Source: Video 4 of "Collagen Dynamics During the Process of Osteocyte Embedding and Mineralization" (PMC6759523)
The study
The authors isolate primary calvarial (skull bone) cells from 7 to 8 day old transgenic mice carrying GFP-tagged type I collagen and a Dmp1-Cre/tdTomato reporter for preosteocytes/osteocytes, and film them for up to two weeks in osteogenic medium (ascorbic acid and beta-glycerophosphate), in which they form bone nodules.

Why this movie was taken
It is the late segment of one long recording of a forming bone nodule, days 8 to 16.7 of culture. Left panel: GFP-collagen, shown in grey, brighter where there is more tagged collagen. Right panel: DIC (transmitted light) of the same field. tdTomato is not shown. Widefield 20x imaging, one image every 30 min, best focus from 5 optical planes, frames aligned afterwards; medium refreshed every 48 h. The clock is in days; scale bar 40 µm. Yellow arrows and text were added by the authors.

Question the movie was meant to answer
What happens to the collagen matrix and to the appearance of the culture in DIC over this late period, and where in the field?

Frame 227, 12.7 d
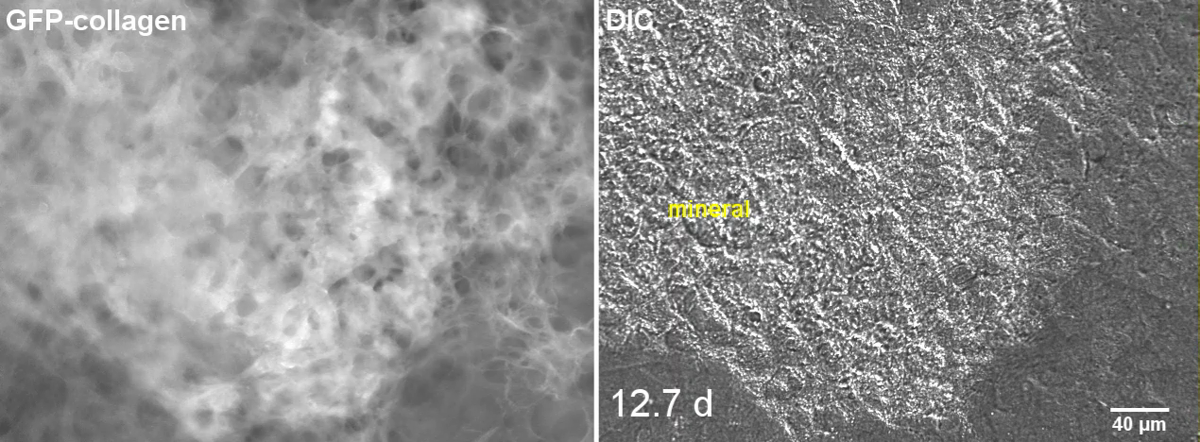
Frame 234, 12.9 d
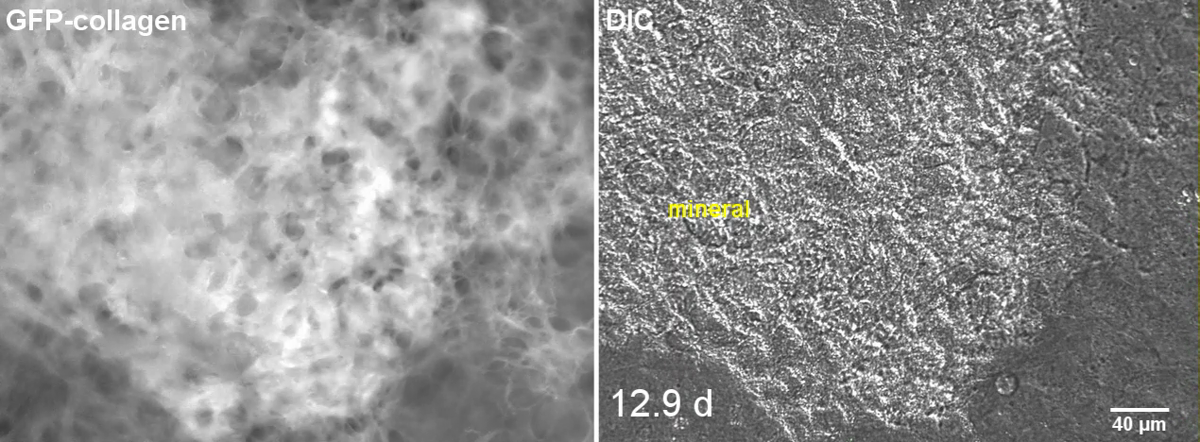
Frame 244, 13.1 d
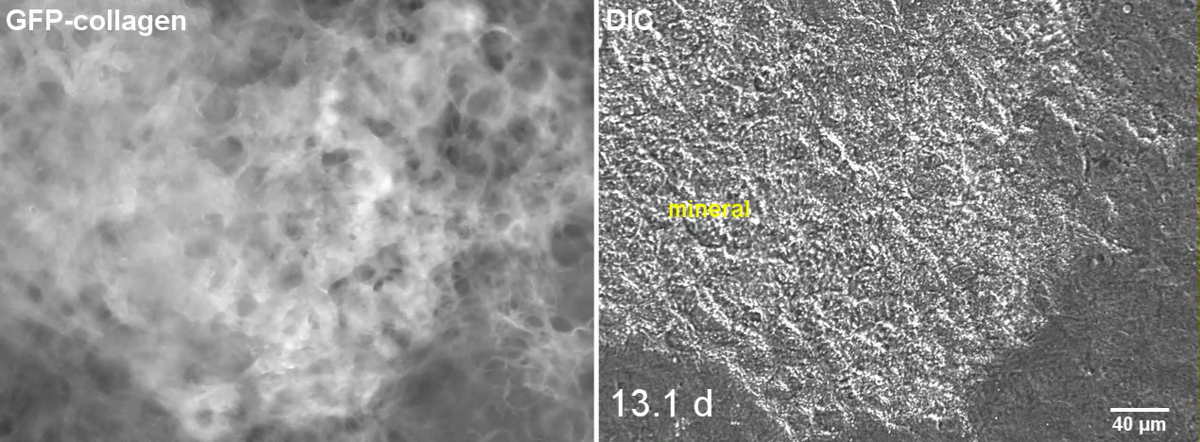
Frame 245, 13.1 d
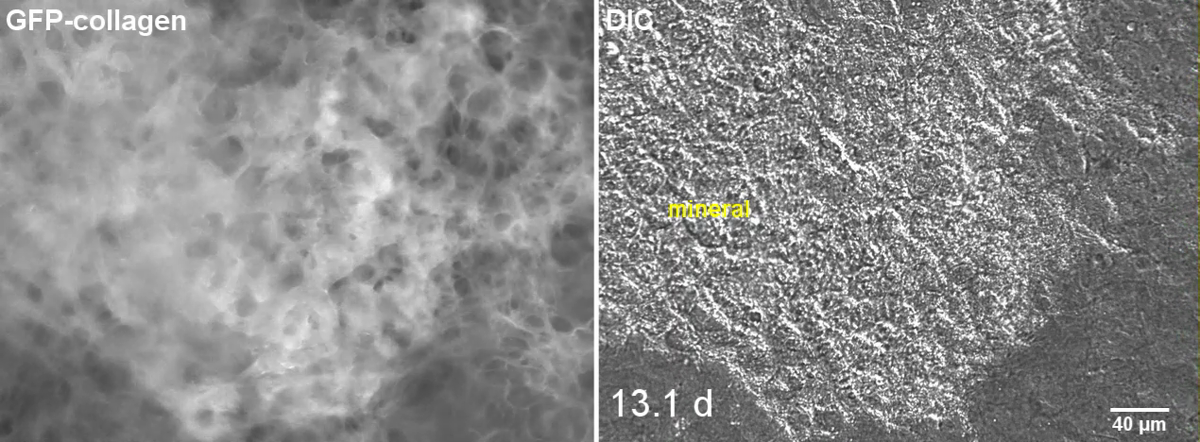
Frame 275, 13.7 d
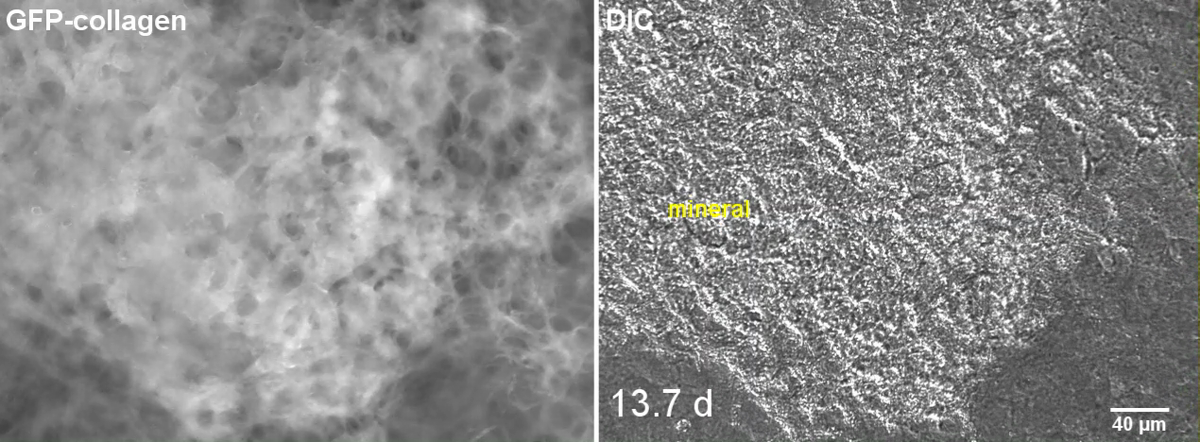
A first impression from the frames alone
Two late mineral bursts each follow an abrupt GFP-collagen brightening. Frames: after the GFP jumps at 12.9 and 14.8 d, coarse grains enter collagen-bearing margin within hours, then nearly stop within about half a day. Interior and collagen-poor texture change little, which argues against focus. Established: medium was refreshed every 48 h, close to the 46 to 50 h spacing of jumps. Inference: renewal may gate crystal growth in steps through phosphate donor, pH or calcium. The main growth from about 9.9 d began between jumps, so renewal cannot be the only trigger.

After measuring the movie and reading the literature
Late bone mineral advances around two of three feedings
Late in the culture of one forming bone nodule, the mineral edge slowed or stood almost still and then advanced in two bursts lasting several hours, each starting within about an hour and a half of a medium change, while an earlier medium change gave no burst.

What could not be tested comes first. There is no feeding log, no shifted feeding and no phosphate, pH or mineral-dye reading, and one feed out of three in this field gave no burst. The claim is therefore about two events in one nodule.

A bone nodule in culture lays down collagen first and mineral later; here most mineral arrives between days 10 and 12. Does the late edge creep steadily or move in bursts?

It moves in bursts. I measured coarse DIC texture, which the authors read as mineral. Between frames 200 and 337, 70% of the gain in textured area falls in 30 of 137 frames. Around frame 234 (12.9 d) growth rises from 0.087 to 0.294% of area per frame, and around 325 (14.8 d) from 0.013 to 0.239%, decaying with time constants of 4.4 and 3.3 h. Grains fill smooth collagen-bearing ground and stay. Interior and collagen-poor texture change by about one unit or less against six to seven at the edge, and a real focus or display change at 337 looks different.

The GFP 'brightening' is only a marker. It lasts one or two frames, and GFP in the recruited ground does not rise over the bursts. Other GFP jumps bring no burst. Fitted onsets fall 1-1.5 h before the jumps although raw traces break with them, so the order is open.

The marker is probably a feed. Figure S1 shows GFP spikes at the same clock times across four movies, which the authors link to 48 h medium changes. Sliding the phase of the 91-frame spacing, 4 of 153 positions match the observed acceleration, a post hoc test on two events.

The best reading is that late mineral growth runs down between feeds and renewal restarts it. Phosphate donor is the likely agent: free phosphate swings with medium changes under beta-glycerophosphate (PMC3688813). That is inference; pH, calcium, serum and a cellular response remain open, since tdTomato also steps at feeds.

Against: no acceleration at the 11.0 d feed, bulk mineralisation starting a day after a feed, and a partly transient rise at 8.9 d. Movie 7 resumes growth near its 11.0 d feed but perhaps 2 h early, so it is not a clean repeat. Movie 5, unmineralised, shows a small optical step at 12.9 d.

The paper reports feed-locked collagen and tdTomato changes but, in the text, Figure 2 and Figure S1 that I saw, no feed-locked mineral. It is a new case of a known kind.

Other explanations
1) Focus, meniscus or illumination change at feeding (7% as the whole effect). For: GFP and DIC jump together; off-nodule texture rose about 1 unit at burst 2; Movie 5 shows a +1 step at 12.9 d; the first frame of burst 2 (325) also rises in the interior. Against: bursts ramp over 5-8 h, are confined to the collagen-bearing edge and persist. The change at 337 looks different: interior falls about 3 units and coarse/fine ratio rises to 0.554.
2) New collagen after fresh ascorbate, then mineralised (8%). For: authors attribute GFP spikes to ascorbate. Against: GFP in recruited pixels does not rise over burst 1 (146 to 137) or burst 2 (151 to 153), though whole-field brightness shifts limit this test.
3) Cell response to fresh serum or medium rather than substrate: tdTomato steps at the same feeds (Fig. S1B). Not excluded; about 25% as a contributor. Fluid shear and debris removal not excluded.
4) Precipitation from fresh medium on collagen: not excluded. On the whole dish: unlikely, since grains avoid collagen-poor ground.
5) Chance alignment or another rhythm: about 10%. Only two events, one field, post hoc test, one feed without a burst.

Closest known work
Nearest opened: PMC3688813 (passages). Same: beta-glycerophosphate medium makes free phosphate swing with each medium change, with hydrolysis quickening over differentiation. Differs: human MSCs, mineral assayed at day 28, no live front. Left as new: the mineral edge of one nodule advancing in 3-5 h pulses at 2 of 3 feeds.
PMC6759523 (source, opened): feed-locked GFP spikes and tdTomato steps; mineral steps not reported in what I read.
PMC4515588 (opened, passages): time-lapse Raman of mineral every 4 h for 24 h with medium exchanged around measurements; feeding not analysed as pacing in passages read.
PMC5865259 (opened, passages): live tetracycline monitoring, 48 h refreshment; no feed-locked kinetics in passages read.
PMC4549203 (abstract opening only): acidosis blocks nodule mineralisation; fits the pH alternative.
PMC6069543 (abstract opening only): live calcein green assay, a suitable test.
No paper with feed-locked mineral-front advance turned up in nine searches of open titles and abstracts.

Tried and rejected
GFP jump as a general predictor of bursts: rejected, jumps at 245, 276-280, 337 and 385 have none. A burst at every feed: rejected, none at 11.0 d. Movie 7 as clean replication: rejected. Movie 7 grains as starting at the 8.9 d feed: rejected for most, visible at frame 110. Strict order 'jump then burst': not resolved. An acceleration peak at frame 375 is interior texture recovering from a dip, read as focus, not front advance. Exponential fits after the 11.0 d feed do not give a burst: area tau 20.4 h, and the edge-pixel fits do not converge. Duplicate frames: none.

